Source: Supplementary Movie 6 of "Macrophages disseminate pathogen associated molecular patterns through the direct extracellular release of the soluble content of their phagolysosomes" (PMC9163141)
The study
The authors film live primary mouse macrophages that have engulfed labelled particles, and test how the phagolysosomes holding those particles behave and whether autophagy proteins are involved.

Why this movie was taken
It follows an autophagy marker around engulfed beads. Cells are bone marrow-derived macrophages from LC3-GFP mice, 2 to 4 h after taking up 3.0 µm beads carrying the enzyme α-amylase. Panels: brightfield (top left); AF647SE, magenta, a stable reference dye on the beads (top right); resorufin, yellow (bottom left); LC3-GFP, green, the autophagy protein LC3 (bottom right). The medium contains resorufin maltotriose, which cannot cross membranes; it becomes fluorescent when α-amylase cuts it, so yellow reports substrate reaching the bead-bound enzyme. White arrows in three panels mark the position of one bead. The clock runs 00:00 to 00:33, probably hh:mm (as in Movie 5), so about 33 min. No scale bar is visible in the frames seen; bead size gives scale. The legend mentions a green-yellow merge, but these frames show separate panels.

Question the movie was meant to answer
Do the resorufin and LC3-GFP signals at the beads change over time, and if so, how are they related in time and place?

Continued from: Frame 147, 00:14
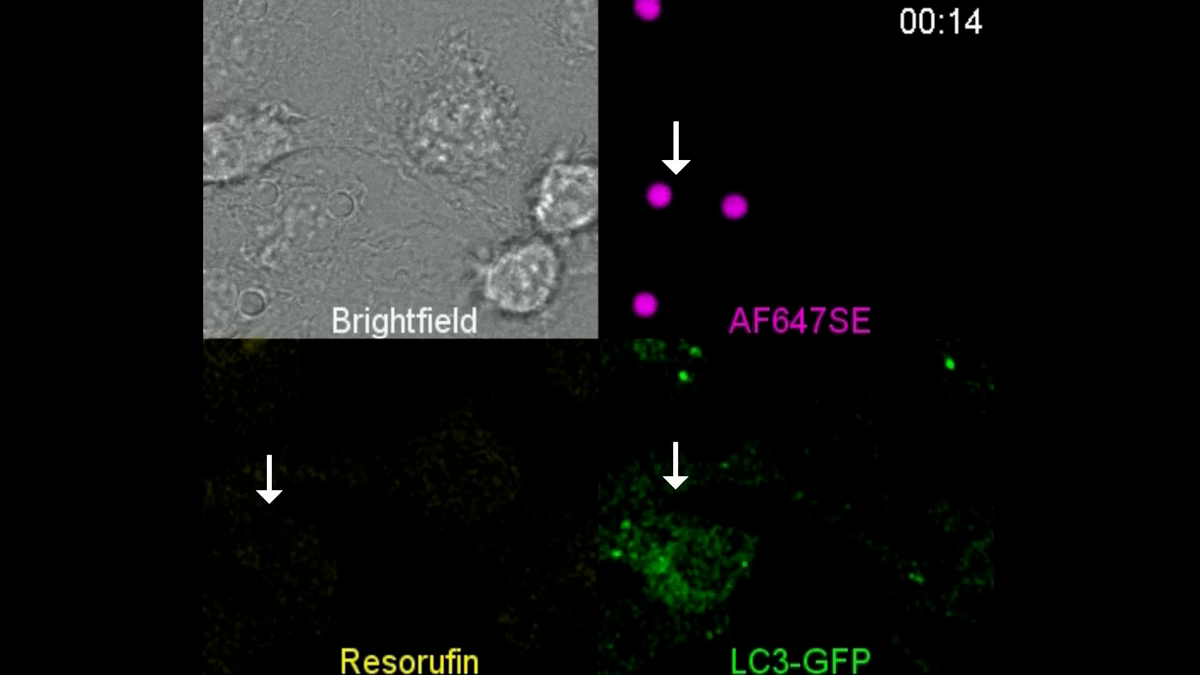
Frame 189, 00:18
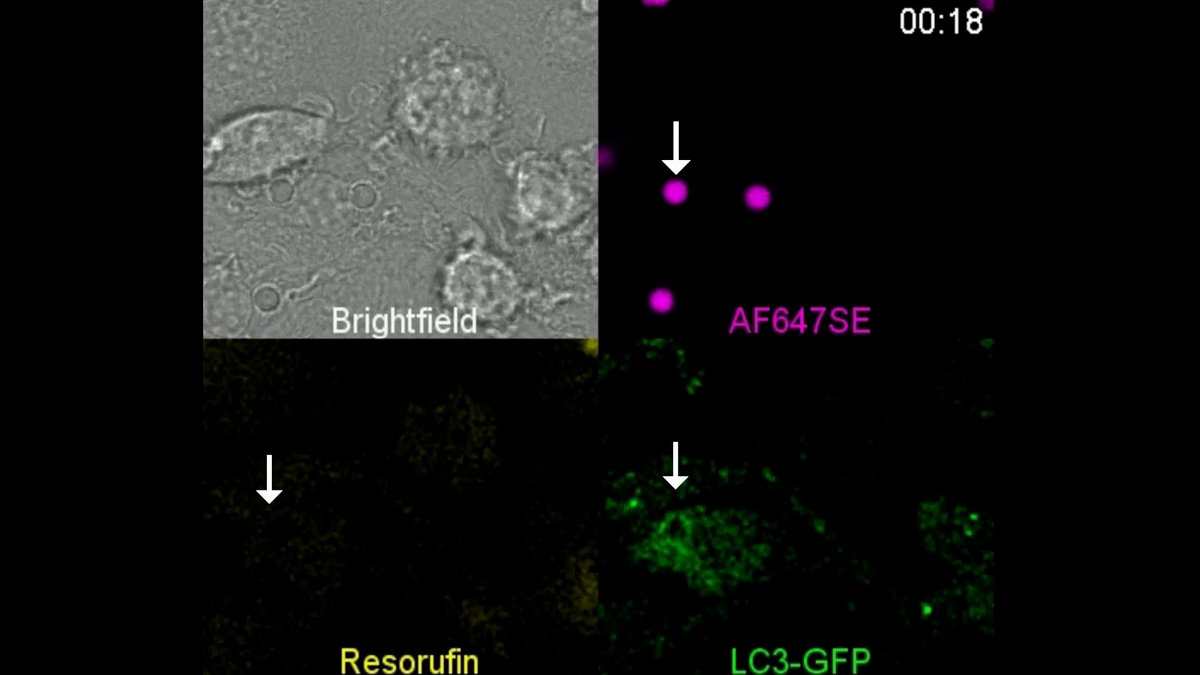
The arrowed phagolysosome has entered a third round. It shows no resorufin at 00:15, a clear bead-sized signal at 00:16, one less than half as bright at 00:17 and only background by 00:18, while AF647SE stays bright. LC3-GFP gives no convincing ring as resorufin appears, begins to gather at the bead by 00:17, and forms a small ring by 00:18, once resorufin has gone. LC3 again lags and outlasts the pulse, as expected if a short membrane or ion disturbance triggers lipidation. The returning signal shows that the bound amylase still works and that earlier coating gave no lasting protection. Whether new medium entered or stored substrate was cut as pH rose remains open.

The second bead remains dark and uncoated. A bead entering from the edge of the view at 00:17 already carries strong resorufin, so its onset was missed. The top-edge bead keeps its product through 00:17; none is detectable at 00:18, when only a sliver of that bead is in view.

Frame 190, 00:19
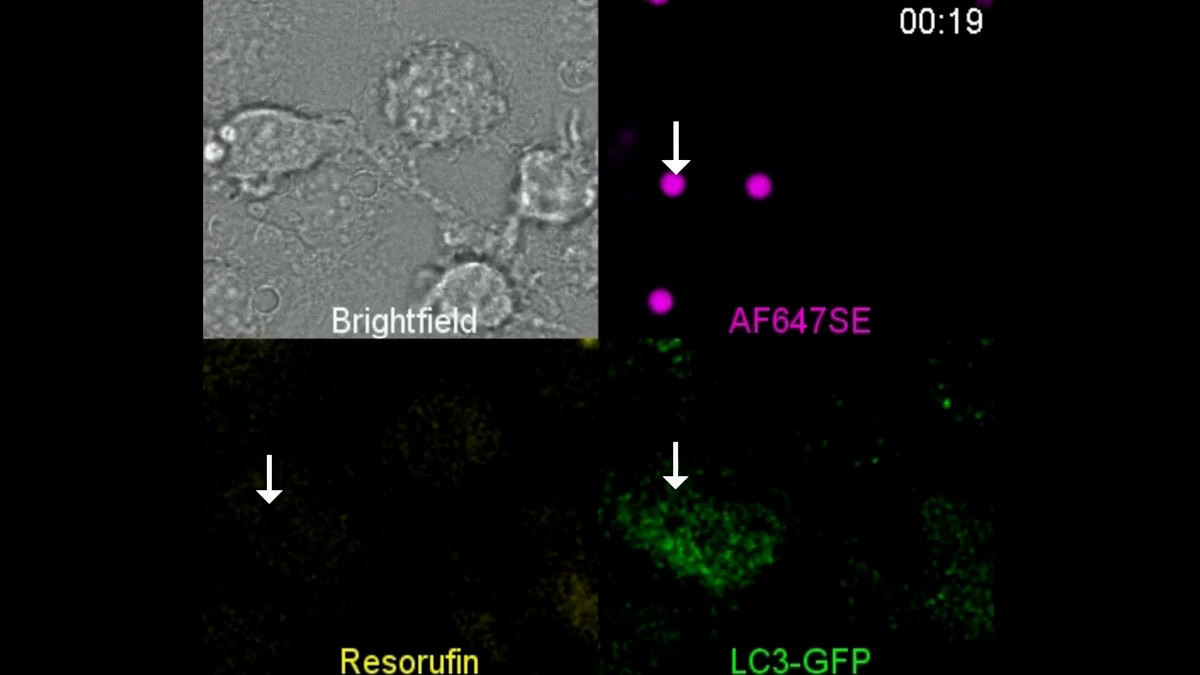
The arrowed phagolysosome appears to be losing its third LC3 coat within about a minute. The small ring of 00:18 has given way to a dark gap in evenly speckled LC3-GFP cytoplasm, with no rim clearly brighter than its surroundings. AF647SE stays bright, so the bead remains in view, but brightfield shows a changed focal plane, which could hide a thin coat. If real, this is the shortest and faintest coat so far: the ring stood out from the cytosol less than in either earlier round and was distinct at only one time point. ATG4 cutting LC3 from lipid, or coated membrane leaving, would still explain its loss. Resorufin stays at background, so the coat fades without detectable new substrate cutting.

The macrophage's LC3-bearing cytoplasm has spread around the second bead, which still makes no resorufin and has no distinct ring. Surrounding cytosolic LC3 is thus not enough to make a coat. The resorufin-bright bead at the corner is leaving the view, so its dimming cannot be read as the end of its pulse.

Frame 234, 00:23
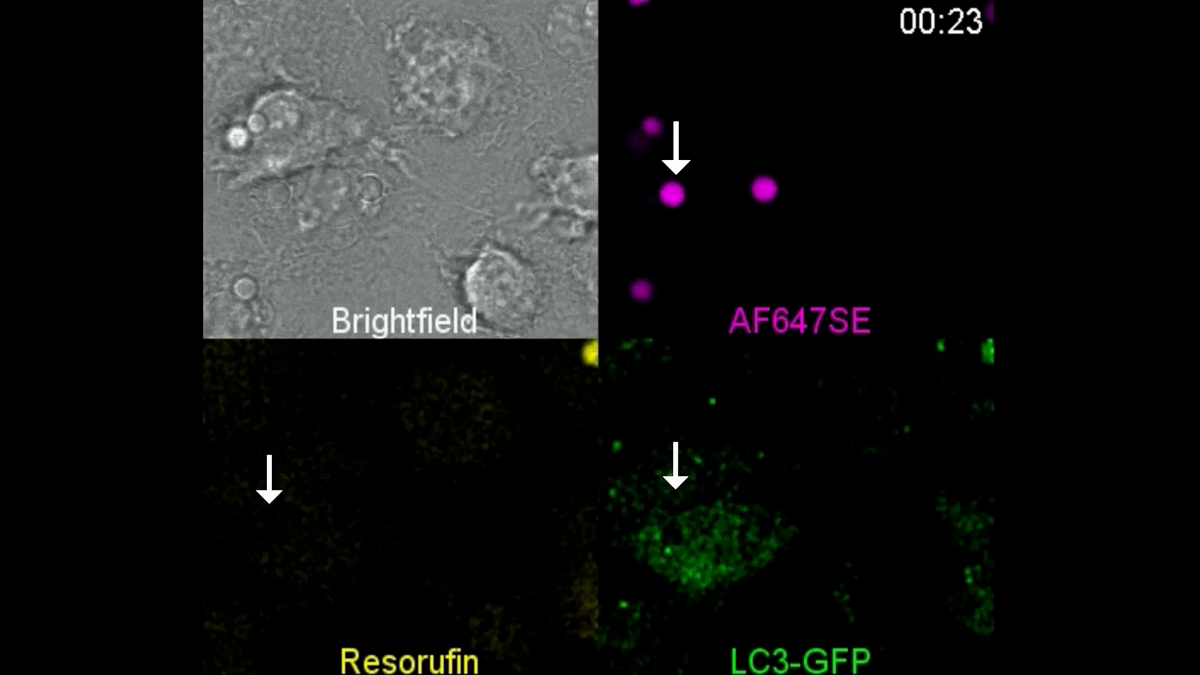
The arrowed phagolysosome is quiet again. From 00:20 to 00:23 it makes no detectable resorufin and sits in an LC3-poor gap without a ring, while AF647SE stays bright. Because the rim stays absent through several changes of focus, the coat loss seen at 00:19 was probably real. A few LC3-GFP spots beside the gap could be leftover coat or ordinary autophagosomes. The quiet spell, now about five minutes, resembles those before the second and third pulses, so it is not evidence of lasting repair. The second bead remains dark and uncoated.

In another macrophage, a bead re-entering at the corner carries strong resorufin, with a bright LC3-GFP patch at the matching position. LC3 may thus accumulate while substrate product is still present, as it did in the arrowed bead's longer second round. However, only part of this bead is visible and its onset was missed, so neither a complete coat nor one unbroken episode since 00:17 can be claimed.

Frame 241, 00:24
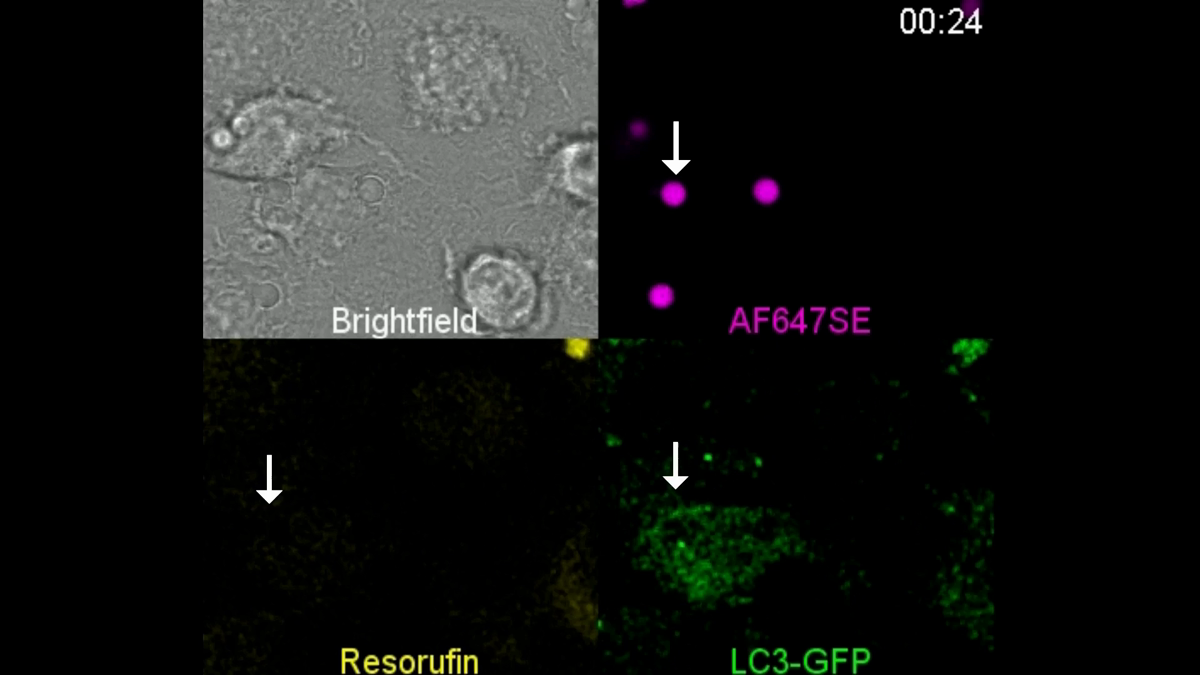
The arrowed phagolysosome stays quiet: it makes no detectable resorufin and has no LC3 ring, while AF647SE remains bright. Its LC3-poor gap is harder to pick out as LC3-GFP cytoplasm spreads around it, but without a distinct rim this is not a fourth coat. The second bead is also still dark and uncoated.

The corner bead, now further into view, still carries strong resorufin and has a bright, clumpy LC3-GFP patch centred on it. This strengthens the earlier suggestion that LC3 can accumulate while product is present, perhaps during prolonged or repeated access of substrate to the amylase. Bleed-through is unlikely to explain the patch: at 00:17 similarly bright resorufin at the corner came with only about a third of this LC3 signal, and the arrowed bead's pulses barely register in the LC3-GFP panel. The patch fills the bead's area, so it could be a coat seen face-on or clustered autophagosomes. Its AF647SE is dim despite the strong resorufin, perhaps from proteolysis of the bead coating or because the bead lies out of focus.

A faint, diffuse resorufin-channel signal has grown in a macrophage at the right edge; escaped product or autofluorescence could explain it.

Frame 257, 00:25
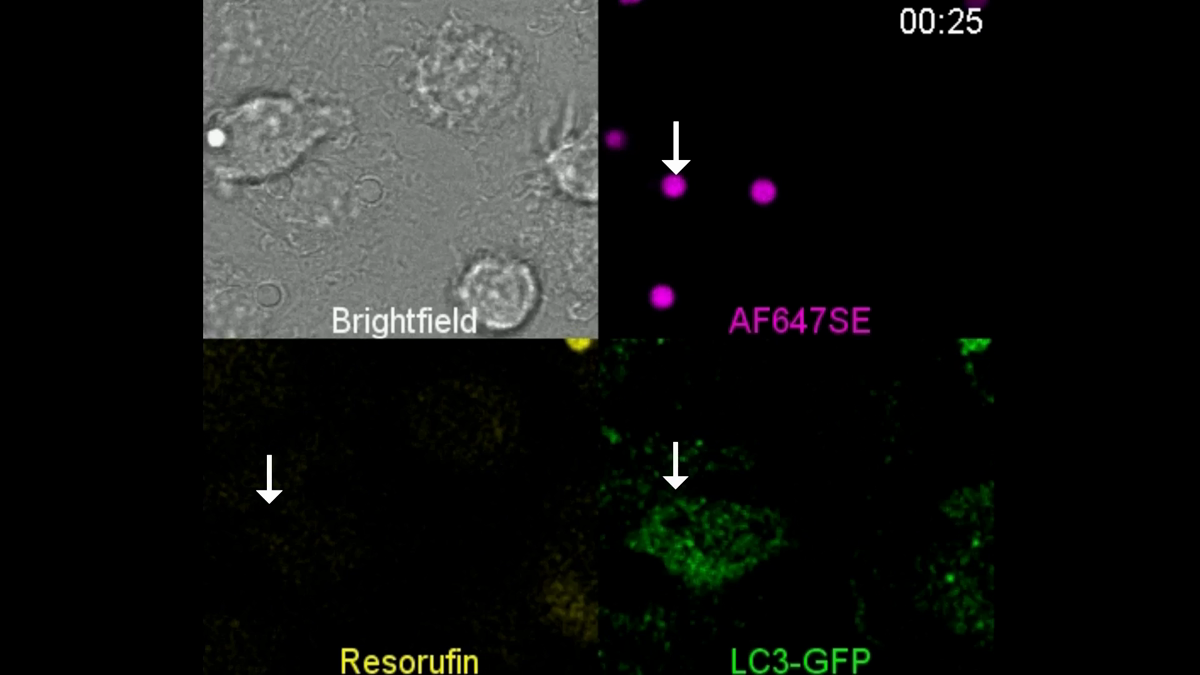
The arrowed phagolysosome remains quiet, with no detectable resorufin at its bright AF647SE bead, so its amylase has made no detectable product since the third pulse ended by 00:18. LC3-GFP again leaves a clear gap at this bead. The speckled edge of that gap is no brighter than the rest of the cytoplasm, so it is more likely displaced cytosol than a new coat.

The macrophage's LC3-bearing cytoplasm has drawn in, and a thin, uneven LC3 outline now surrounds the gap at the second bead. Because this bead has made no detectable resorufin and lies at the cell margin, the outline is probably cytoplasm squeezed around it, though weak LC3 recruitment cannot be excluded. A change of focus could also sharpen both gaps.

The corner bead keeps strong resorufin and its LC3-GFP patch but is moving out of view, so neither can be timed. In the right-edge macrophage, LC3-GFP is clumpier while the resorufin-channel signal stays diffuse, without a bead-shaped source.

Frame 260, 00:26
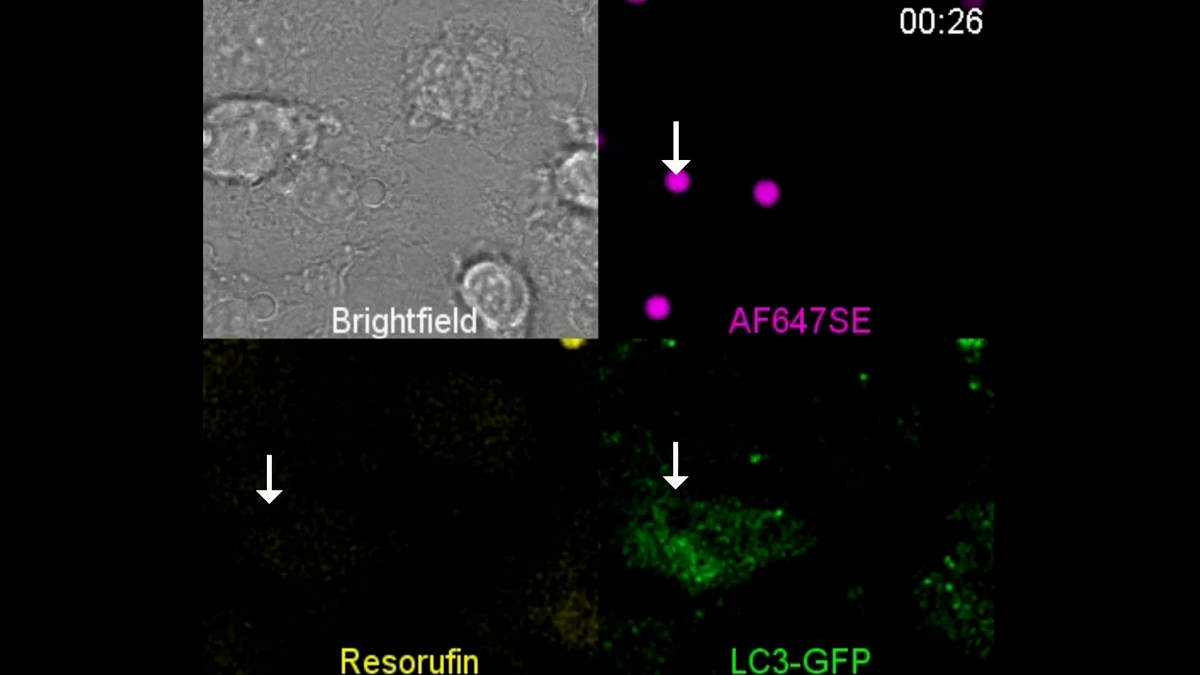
The arrowed phagolysosome stays quiet for another minute: its amylase makes no detectable product, and no LC3 coat returns although AF647SE is still bright. The quiet spell since the third pulse has now reached about eight minutes, longer than either earlier gap. That could mean the compartment has become more stable, but with three irregular pulses it may be chance.

The macrophage's LC3-bearing cytoplasm has spread and drawn out to a point beyond the second bead. The arrowed bead still leaves a clear dark gap, while the gap at the second bead is now partly filled with speckle and its thin LC3 outline has gone. This supports squeezed cytoplasm or a focus effect there over a true coat. A bright LC3 punctum lies just off that bead, perhaps an ordinary autophagosome, since the bead still makes no detectable resorufin.

The corner bead keeps strong resorufin, but too little of it is in view to judge its LC3.

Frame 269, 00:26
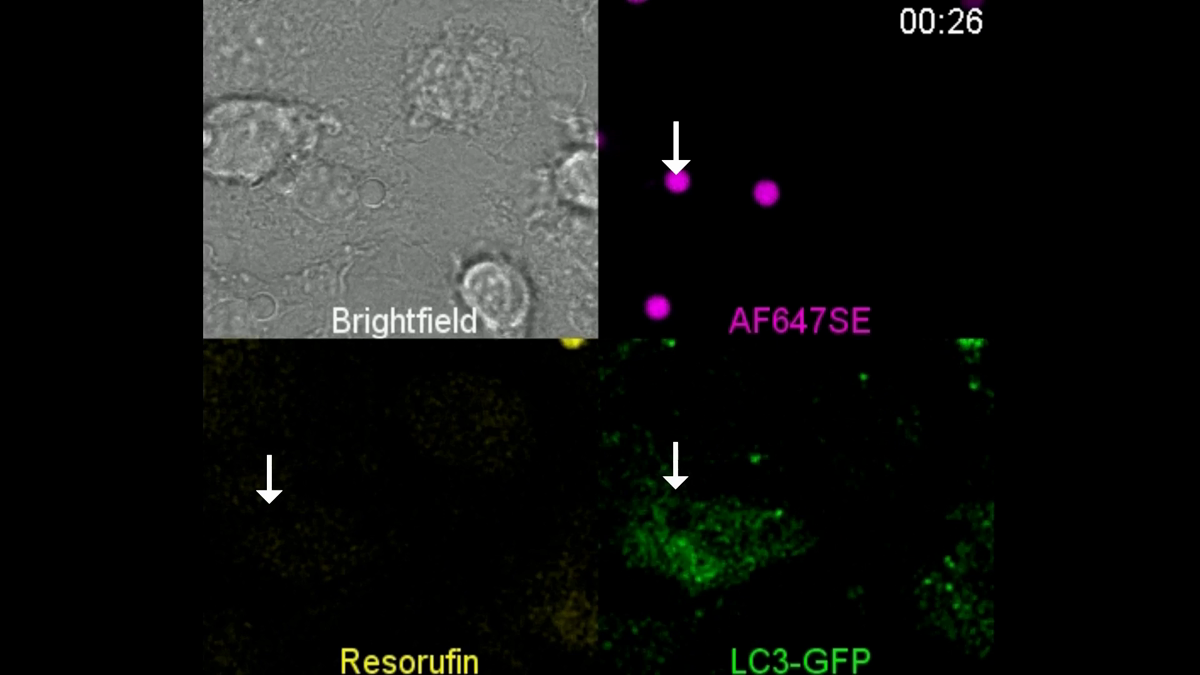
The macrophage has not visibly changed. The clock still reads 00:26 and all the panels match, so this is the same time point held on screen and adds nothing to the length of the quiet spell. The arrowed phagolysosome still makes no detectable resorufin and has no LC3 coat. Close up, its LC3-poor gap is a distinct dark hole with no brighter rim. That supports a bead simply displacing cytosol, with little lipidated LC3 on its membrane.

The unchanged LC3 puncta cannot be called stable structures, nor the corner bead's resorufin a sustained plateau. Only later time points can show whether this compartment has truly settled or is between pulses, since nothing here measures its pH or whether its membrane is sealed.

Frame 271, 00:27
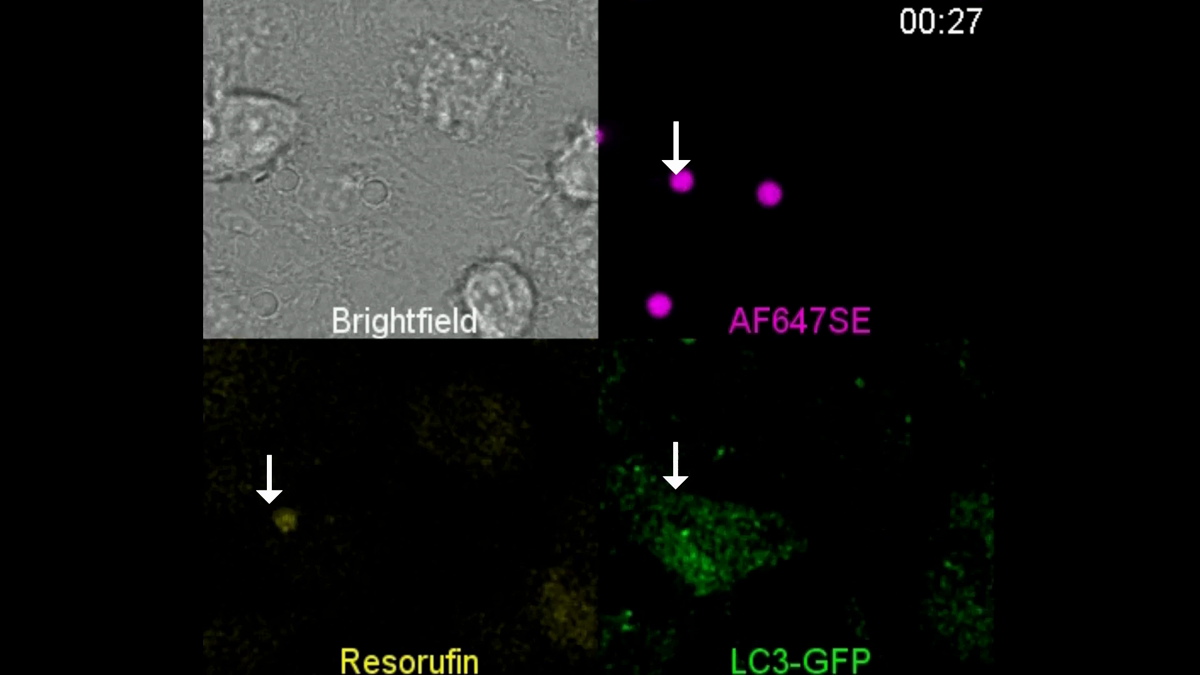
The arrowed phagolysosome has started a fourth round: substrate is being cut at its amylase again, ending about nine minutes of quiet. Bead-sized resorufin appears within one clock minute at the AF647SE bead, which was equally bright when resorufin was at background, so refocusing alone is unlikely. My suggestion at 00:26 that this compartment might have become more stable now looks wrong. Onsets at 00:01, 00:07, 00:16 and 00:27 are progressively further apart, perhaps chance with so few events. Renewed entry of medium, a vesicle delivering it, or a pH rise acting on stored substrate would all fit.

LC3-GFP forms no ring at this onset. The gap has become less distinct, and a bright punctum lies at the bead's inner edge; this could be early recruitment or a passing autophagosome. Resorufin therefore again precedes any recognizable coat.

The second bead remains dark and uncoated, so the trigger still appears local to one compartment rather than shared across the macrophage. The corner bead has left the view.

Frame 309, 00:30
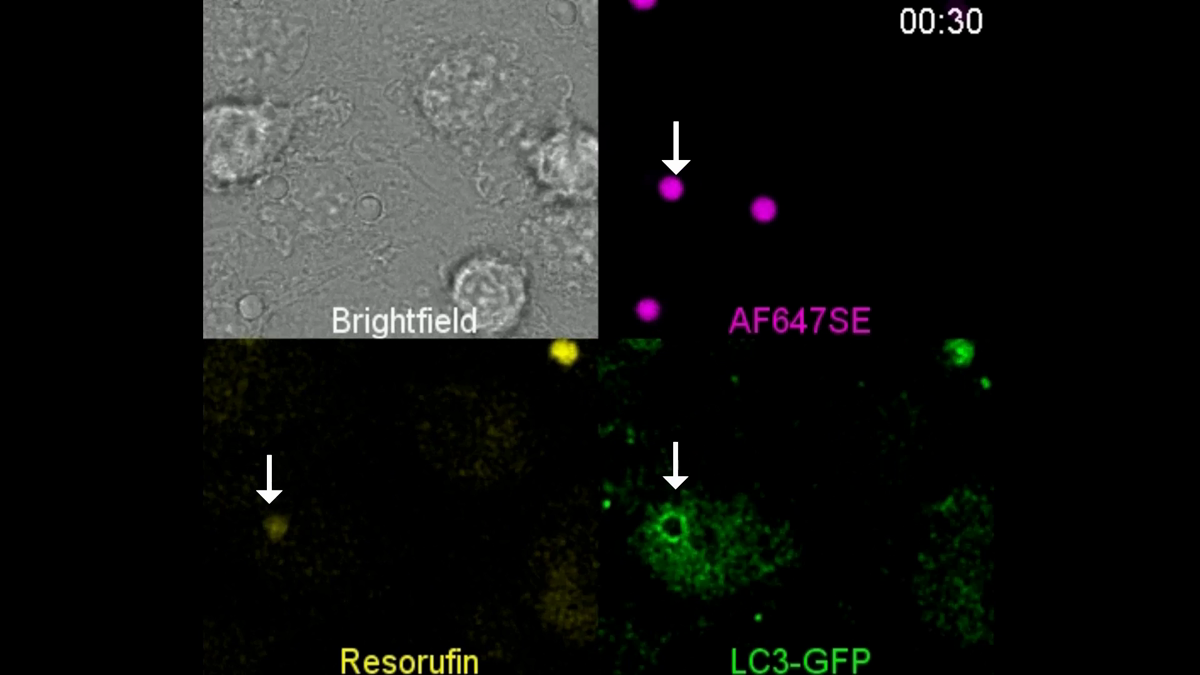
The arrowed phagolysosome has acquired its fourth LC3 coat, this time while it still holds product. LC3-GFP forms a ring by 00:28, one clock minute after resorufin appeared, and at 00:30 it is a complete coat, about three and a half times as bright as the cytosol. The punctum at the bead's edge at 00:27 may therefore have been early recruitment. Resorufin dips slightly at 00:28 but is back at its onset brightness at 00:29 and 00:30. It fills the bead while LC3 surrounds a dark centre, so bleed-through cannot explain the ring.

As in the second round, LC3 arrives without waiting for the compartment to go dark. This fits lipidation triggered by the disturbance itself, and two minutes of coating have not reduced the product. Continued substrate cutting keeping pace with loss, or good retention of product already made, could sustain it.

The second bead remains dark and uncoated, so cell-wide LC3 activation is unlikely. The corner bead has re-entered with strong resorufin and an LC3-GFP patch, again showing both together, though its onset remains unknown.

